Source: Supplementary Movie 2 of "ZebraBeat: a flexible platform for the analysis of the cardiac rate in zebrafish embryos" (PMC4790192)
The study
The authors develop an image-based method and software to measure heart rate in living zebrafish embryos from fast confocal recordings. It uses either the changing area of the heart chamber or the amount of blood cells in it.

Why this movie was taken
It is an example of the raw recordings the method uses. It shows the heart of one live, tricaine-anaesthetised Tg(kdrl:GFP)s843;Tg(gata1:DsRED)sd2 embryo at 96 hpf, with no test drug or gene knockdown mentioned. Green is GFP in endocardial and endothelial cells; red is DsRED in red blood cells; grey is bright-field. Single merged panel. The paper says the atrium, ventricle and bulbus arteriosus are in view, but the frames carry no labels. Resonant-scanning confocal, 20X dry objective. The methods give a minimum interval of 15 ms (about 67 frames per s, 4.54 s in total); the caption says "shown at the temporal resolution 5fps", so the real interval between frames in this file is uncertain. No clock or scale bar; many frames are repeats.

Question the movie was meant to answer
How do the heart walls and the blood cells inside the heart move as it beats?

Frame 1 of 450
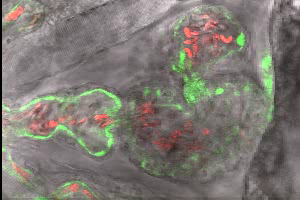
This is a two-chambered larval heart pumping in series: venous blood enters the atrium, crosses the atrioventricular canal into the ventricle, and leaves through the elastic bulbus arteriosus toward the ventral aorta and gills. From their shapes and connections, I take the smaller rounded chamber as the atrium, the large central one as the ventricle, and the pear-shaped vessel on its headward side as the bulbus.

Cardiomyocytes do the squeezing but carry no fluorophore, so bright-field shows their wall. kdrl:GFP marks the endothelial lining: a crisp line around the bulbus, patchier in the ventricle, probably because its endocardium is folding around early trabeculae. The dense GFP cluster between atrium and ventricle probably belongs to the atrioventricular canal, where endocardial cells form the valve. gata1:DsRED marks the erythrocytes, so wall motion and blood transfer, the two signals used to measure heart rate, can be followed together.

Now ejection is probably already under way. The bulbus is wide, smooth-lined and filled with erythrocytes up to its narrow ventricular inlet, while the ventricle, still broad, has nearly cleared its side away from the outlet and gathers its cells in the bulbus-facing and central part. The atrium holds some blood above a packed, apparently closed canal. One frame cannot fix the phase or flow direction; the next wall movements must decide that.

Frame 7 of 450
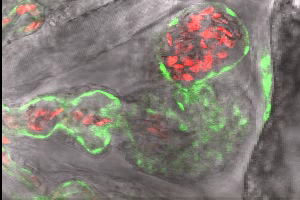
The ventricle is well into systole while the atrium refills, which settles the phase left open before: the first frame caught an ejection already in progress, with the bulbus filled and the atrium only partly refilled. The ventricular wall has since pulled in further, most clearly on the side away from the bulbus, and its visible erythrocytes have dwindled to a small group facing the outlet. This fits ejection into the bulbus, although single cells cannot be followed across and some may have left the optical plane. Ventricular kdrl:GFP looks denser, probably because the shortening myocardium crowds and folds its endocardium.

The atrium has rounded out and packed with erythrocytes, its lining stretched into a thin, smooth line. The atrioventricular GFP cluster holds no visible erythrocytes between the full atrium and emptying ventricle, consistent with a closed valve. The contracting ventricle probably also draws the atrial floor toward itself, helping filling. The bulbus changes little in outline, so inflow and onward drainage may be roughly balanced.

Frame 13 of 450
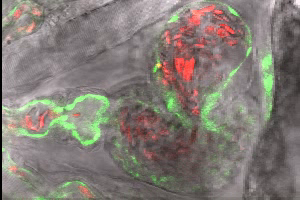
The ventricle has passed into diastole and is refilling through an open atrioventricular canal. The GFP cluster between the chambers first parts into two masses with a faint trickle of erythrocytes between them. It then opens into a funnel lined by cells reaching toward the ventricle, which strongly supports it being the valve-forming endocardium. As the myocardium relaxes, falling ventricular pressure probably lets atrial pressure push the valve open.

The atrium's far wall has barely moved inward, so this looks like early, largely passive filling, although the start of atrial contraction cannot be excluded. The ventricle expands toward the bulbus, its crowded endocardium spreads to the margin, and many dim erythrocytes, blurred by motion or out of focus, occupy the lumen.

The bulbus beside the ventricle has meanwhile narrowed and nearly cleared of erythrocytes, while cells remain farther downstream. This suggests elastic recoil driving blood onward. Its ventricular inlet shows no returning cells, so backflow is an unlikely source of the refill.

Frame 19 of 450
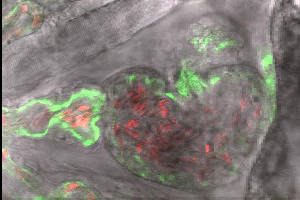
The atrium has now contracted, completing ventricular filling, and the ventricle appears to be starting its next ejection. Atrial muscle shortening collapses the chamber and crowds its once-thin kdrl:GFP lining into clumps. The last visible erythrocytes leave as a narrow stream between the valve-forming endocardial masses. Filling is therefore substantially active, after the probable passive start noted earlier. The ventricle bulges up on both sides of the canal. Its erythrocytes lie mainly on the outlet side and along the wall facing the canal, while few enter the part beside the canal away from the outlet, probably because the inflow jet is directed past it.

The stream then disappears and the two GFP masses meet, consistent with valve closure as ventricular pressure overtakes atrial pressure. At about the same time, erythrocytes abruptly fill the previously almost empty bulbus. Early ventricular ejection best explains this, although the ventricle has barely shrunk and its outlet shows no connecting stream; some backflow from the downstream vessel cannot be excluded. The atrium still shows no returning erythrocytes, so its refill is not yet evident in this plane.

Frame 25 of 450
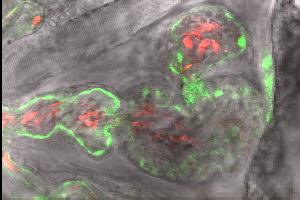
The ventricle is now clearly ejecting while the atrium relaxes and refills. The ventricular wall draws in, most visibly beside the bulbus. The remaining erythrocytes thin out on the side away from the outlet and streak toward it, and some now reach the bulbus inlet. The bulbus widens, its kdrl:GFP lining smoothing from folded to stretched, and erythrocytes then fill the vessel downstream. That order favours forward ejection over the backflow left open earlier. The elastic bulbus is probably storing part of the stroke, so the steady balance I proposed for the earlier systole does not describe this whole phase.

Meanwhile the atrial lining unfolds into a ring, first around a few dim erythrocytes, then around a bright group. The atrioventricular endocardium stays packed into one mass with no stream through it, so venous inflow through an inlet outside this plane is the likeliest source. A small leak cannot be excluded, but the valve appears to hold against ventricular pressure. The shrinking ventricle may also help draw the atrium open.

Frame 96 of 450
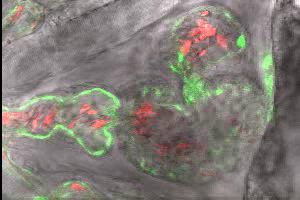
The heart is repeating the same beat, with no visible sign of weakening, dilation or lost atrioventricular coordination. About three beats after the last note it is again in ventricular ejection with early atrial refilling, and the bulbus lining has the same stretched outline.

The latest beat refines the sequence. The atrium collapses abruptly while the ventricle fills, and the valve-forming endocardium then closes around an empty canal while the bulbus is still folded and nearly free of cells. The bulbus next widens and fills, and only then does the atrium regain many erythrocytes. Closure here comes before most bulbus filling, but by no more than one sampled step, about an eighth of a beat, so a brief pressure build-up before ejection is plausible rather than shown. Atrial refill is slower than its collapse, probably because venous pressure and relaxation fill it gradually, whereas muscle shortening empties it.

One beat earlier the valve may have leaked. The canal was empty and the atrium collapsed; then an erythrocyte lay inside the joined endocardial masses during early ejection, next one lay at their atrial face, and then one sat on the atrial floor. If these are the same cell, it was pushed backward, though cells entering the plane could look similar.

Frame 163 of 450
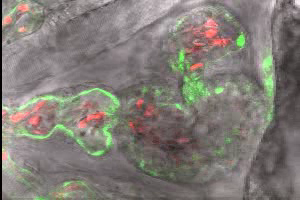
The heart is holding a steady rhythm: about three beats later, the ventricle is again ejecting and the atrium has begun to refill. Chamber size and valve position at this phase are unchanged, so I see no sign of failing contraction.

The two chambers empty to different degrees. The ventricle still holds a group of erythrocytes near its outlet just before the valve opens, so it keeps a residual volume that mixes with the next inflow. The atrium loses nearly all its visible erythrocytes, though the collapsed chamber may partly leave the plane.

As the ventricle fills, its wall bulges toward the bulbus, whose lining shifts headward and crumples. Displacement by the ventricle may therefore add to the elastic recoil I proposed.

In this beat the valve masses are still slightly apart in the emptied canal while the bulbus is folded; next they are joined and the bulbus is filled, so the closure-before-filling order is not resolved here. Two beats earlier an erythrocyte was again caught inside the joining masses just after the canal had looked empty. The next view showed none there, so its direction is unknown, but this second such cell keeps a small leak possible. The lone erythrocyte now on the valve's atrial side could be venous inflow or leaked blood.

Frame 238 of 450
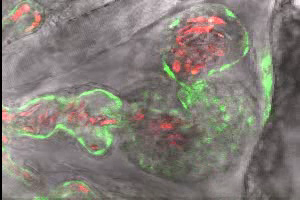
The heart keeps its beat, about three cycles on, with no lasting change in chamber size, wall motion or valve behaviour. It is now a little later in ventricular ejection: erythrocytes lie on both sides of the ventricular outlet, a small group remains in mid-ventricle, and the atrium is fuller.

Atrial refill in the latest beat looks venous. Its first returning erythrocytes appear well inside the chamber, while the valve-forming endocardium is packed shut, and cells reach the valve's atrial side only afterward. One beat earlier, however, a dim erythrocyte already lay against the valve's atrial face as refill began. Most inflow is therefore probably venous, with a small, intermittent leak still possible. Curved rows of erythrocytes near the atrial roof may reflect swirling inflow, although scan blur could contribute.

The atrial endocardium deforms with each fill: the cell at the chamber's corner is rounded when the atrium is small, then flattens along the wall, probably by passive stretch.

Erythrocytes also enter the bulbus while its lining is still folded, before it fully widens, consistent with ejected blood distending it.

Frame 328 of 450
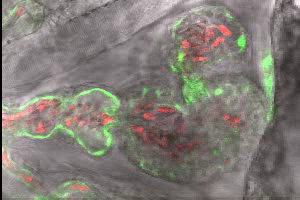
The heart is still driving the same coordinated beat about four cycles on, now somewhat earlier in ventricular ejection, with the atrium only partly refilled. This beat lasts about 23 frames, close to the earlier ones, and the chambers reach similar extremes, so neither rhythm nor filling has visibly drifted. Fewer erythrocytes are back in the atrium than at nearly the same point one beat before although its outline is similar, probably uneven delivery or sampling by a thin plane.

The valve-forming endocardium changes shape as well as position. It parts into a narrow mass and a rounder, ring-outlined one, stretches along both sides of the inflow funnel, then thickens beside the stream. This suggests soft cushions or young leaflets yielding to flow and myocardial motion.

In three successive beats an erythrocyte is caught at the closing valve. In the last two it sits between the masses soon after the inflow stream, so it may simply be the trapped tail of that stream. In the first, the canal looked empty before a cell appeared at the atrial end of the closed masses; a cell then stayed there and next lay on the atrial floor. That order suggests a small backward passage, although an out-of-plane cell could mimic it.

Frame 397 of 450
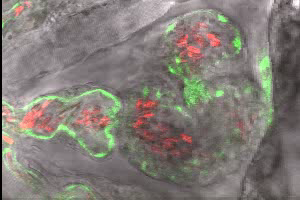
The heart is completing about three more beats without visible change in its working state. The ventricle is again ejecting into a widened bulbus, the atrium has begun refilling behind closed valve-forming endocardium, and the beat still spans about 23 frames.

In the latest beat, as in earlier ones, the inflow does not spread evenly through the ventricle: erythrocytes gather toward the outlet and along the wall facing the canal, while a region beside the valve, away from the outlet, stays almost free of them. The inflow jet probably carries past this pocket. Its return beat after beat makes chance packing unlikely, although wall tissue crossing the plane could look the same.

As the bulbus empties, its kdrl:GFP-lined neck also narrows strongly, while erythrocytes remain downstream. Besides elastic recoil, this narrowing might limit backflow during ventricular filling.

The canal is empty as the valve masses come together, and the first returning erythrocyte then lies well inside the atrium. Two beats earlier, by contrast, erythrocytes lay against the valve's atrial face as refill began. Leakage is therefore not a consistent feature of closure, and venous refill remains the better explanation for most of the returning blood.

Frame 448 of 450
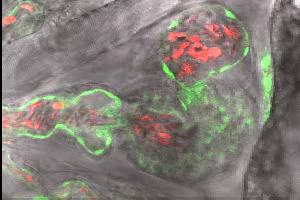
The heart is now late in ventricular ejection about two beats on, further along than in the last note. The ventricle has shortened around a last group of erythrocytes drawn toward its outlet, with its kdrl:GFP lining crowded. The atrium has regained about four-fifths of its largest outline in the previous beat and is still filling above a closed canal, its floor drawn down taut toward the valve, which fits ventricular shortening helping to fill it.

The bulbus inlet adds a detail. As the ventricle shrinks, endocardium thickens on both sides of the stream and erythrocytes pass between, leaving the bulbus side pockets almost empty. As the ventricle begins to refill, this lining crowds the inlet beside a nearly cleared proximal bulbus. It may be the outlet valve closing, although the inlet shifting through the plane could look similar.

After atrial collapse, erythrocytes lie just below the joined atrioventricular masses without visibly crossing, consistent with a competent valve in this beat. The beat remains about 23 frames, so the pump ends the recording as steady as it began.

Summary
This heart works as two muscle pumps in series feeding an elastic outlet. Atrial contraction completes ventricular filling, the valve-forming endocardium closes, and the ventricle ejects into the bulbus while the atrium refills, probably mostly from the veins.

The recording opens with ejection already under way (frame 1). Late systole (frame 7) gives way to filling through the open canal (frame 13). The atrium has collapsed against a full ventricle by frames 16–19, and the ventricle ejects again by frame 25. Near frame 448, late ejection leaves a shortened ventricle with residual erythrocytes and an atrium at about four-fifths of its full outline above the closed canal. The bulbus widens during ejection, then folds and nearly clears while the ventricle fills, its projected outline shrinking by roughly 40%, probably passing stored blood onward.

The heart makes about 19 regular beats of roughly 23 frames. Each image is stored three times, so a beat is sampled only about eight times. Near frames 74 and 401 the bulbus reaches slightly farther toward the ventricle than at the same phase of other beats, but no lasting drift follows. At the minimum 15 ms per image a beat would last under 120 ms, implausibly short for a larva, so the true interval is probably longer and I give no heart rate.

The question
The movie answers this partly: clearly for the walls and overall blood transfer, less so for individual cells. Atrium and ventricle alternate. The atrium empties in about an eighth of a beat as the ventricle bulges with erythrocytes (frames 13–19), then refills over more than half a beat, mostly as the ventricle shortens (frames 25, 96 and 448). Erythrocytes stream through the open canal in frames around 13–18, gather toward the ventricular outlet, and fill the widened bulbus (frames 96 and 328).

Ordering all beats by phase, and assuming they are alike, the inflow stream ends, the canal is mostly empty for about a tenth of a beat, the valve masses join, and the bulbus begins to fill almost at once. Closure therefore comes at or just before ejection.

The valve may leak slightly in some beats. In five of about 19, an erythrocyte lies at or within the closing masses; in three of them (around frames 68, 113 and 278) the canal had just looked empty, and in two a cell then appears on the atrial floor. In other work, backward flow is normal at about 36–72 hpf (PMC8779957), and at least one leaflet is well developed by 96 hpf (PMC2773122), so a small residual leak would be plausible. Single erythrocytes cannot be followed between chambers, and one plane gives no volumes, so leakage and absolute speeds remain unproven.

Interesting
1. The bulbus shifts headward and folds as the ventricle bulges toward it (frame 19), so displacement may help empty it. However, the bulbus already narrows and loses most of its erythrocytes before the ventricle enlarges, so elastic recoil probably starts the emptying. The teleost bulbus is known as such an elastic reservoir (PMC4735684). I am confident of the movement and order, less of the mechanism. Fast volumetric imaging with flow tracking, with and without softened bulbus elastin, could separate the two, although losing elastin b also changes bulbus cell fate.

2. The atrium refills while its floor is drawn toward the shortening ventricle (frame 448), so ventricular systole may aid venous return by suction. My confidence is moderate, since venous pressure alone could suffice. Blocking or pacing ventricular contraction optogenetically while measuring atrial inflow would test this.

3. In beat after beat, a ventricular region beside the valve, away from the outlet, stays almost free of erythrocytes as the chamber fills: about 2% of it is covered, against about 40% on the outlet side. It could be a slow-flow pocket exposing local endocardium to different shear. In other zebrafish studies, reversing flow induces klf2a at the forming valve (PMC2773122), and klf2 genes protect the myocardial wall (PMC6329608). I am confident of the sparse region in this plane, but not of slow flow, because tissue crossing the plane could look alike. Volumetric erythrocyte or tracer-particle velocimetry combined with a klf2a reporter would test it.

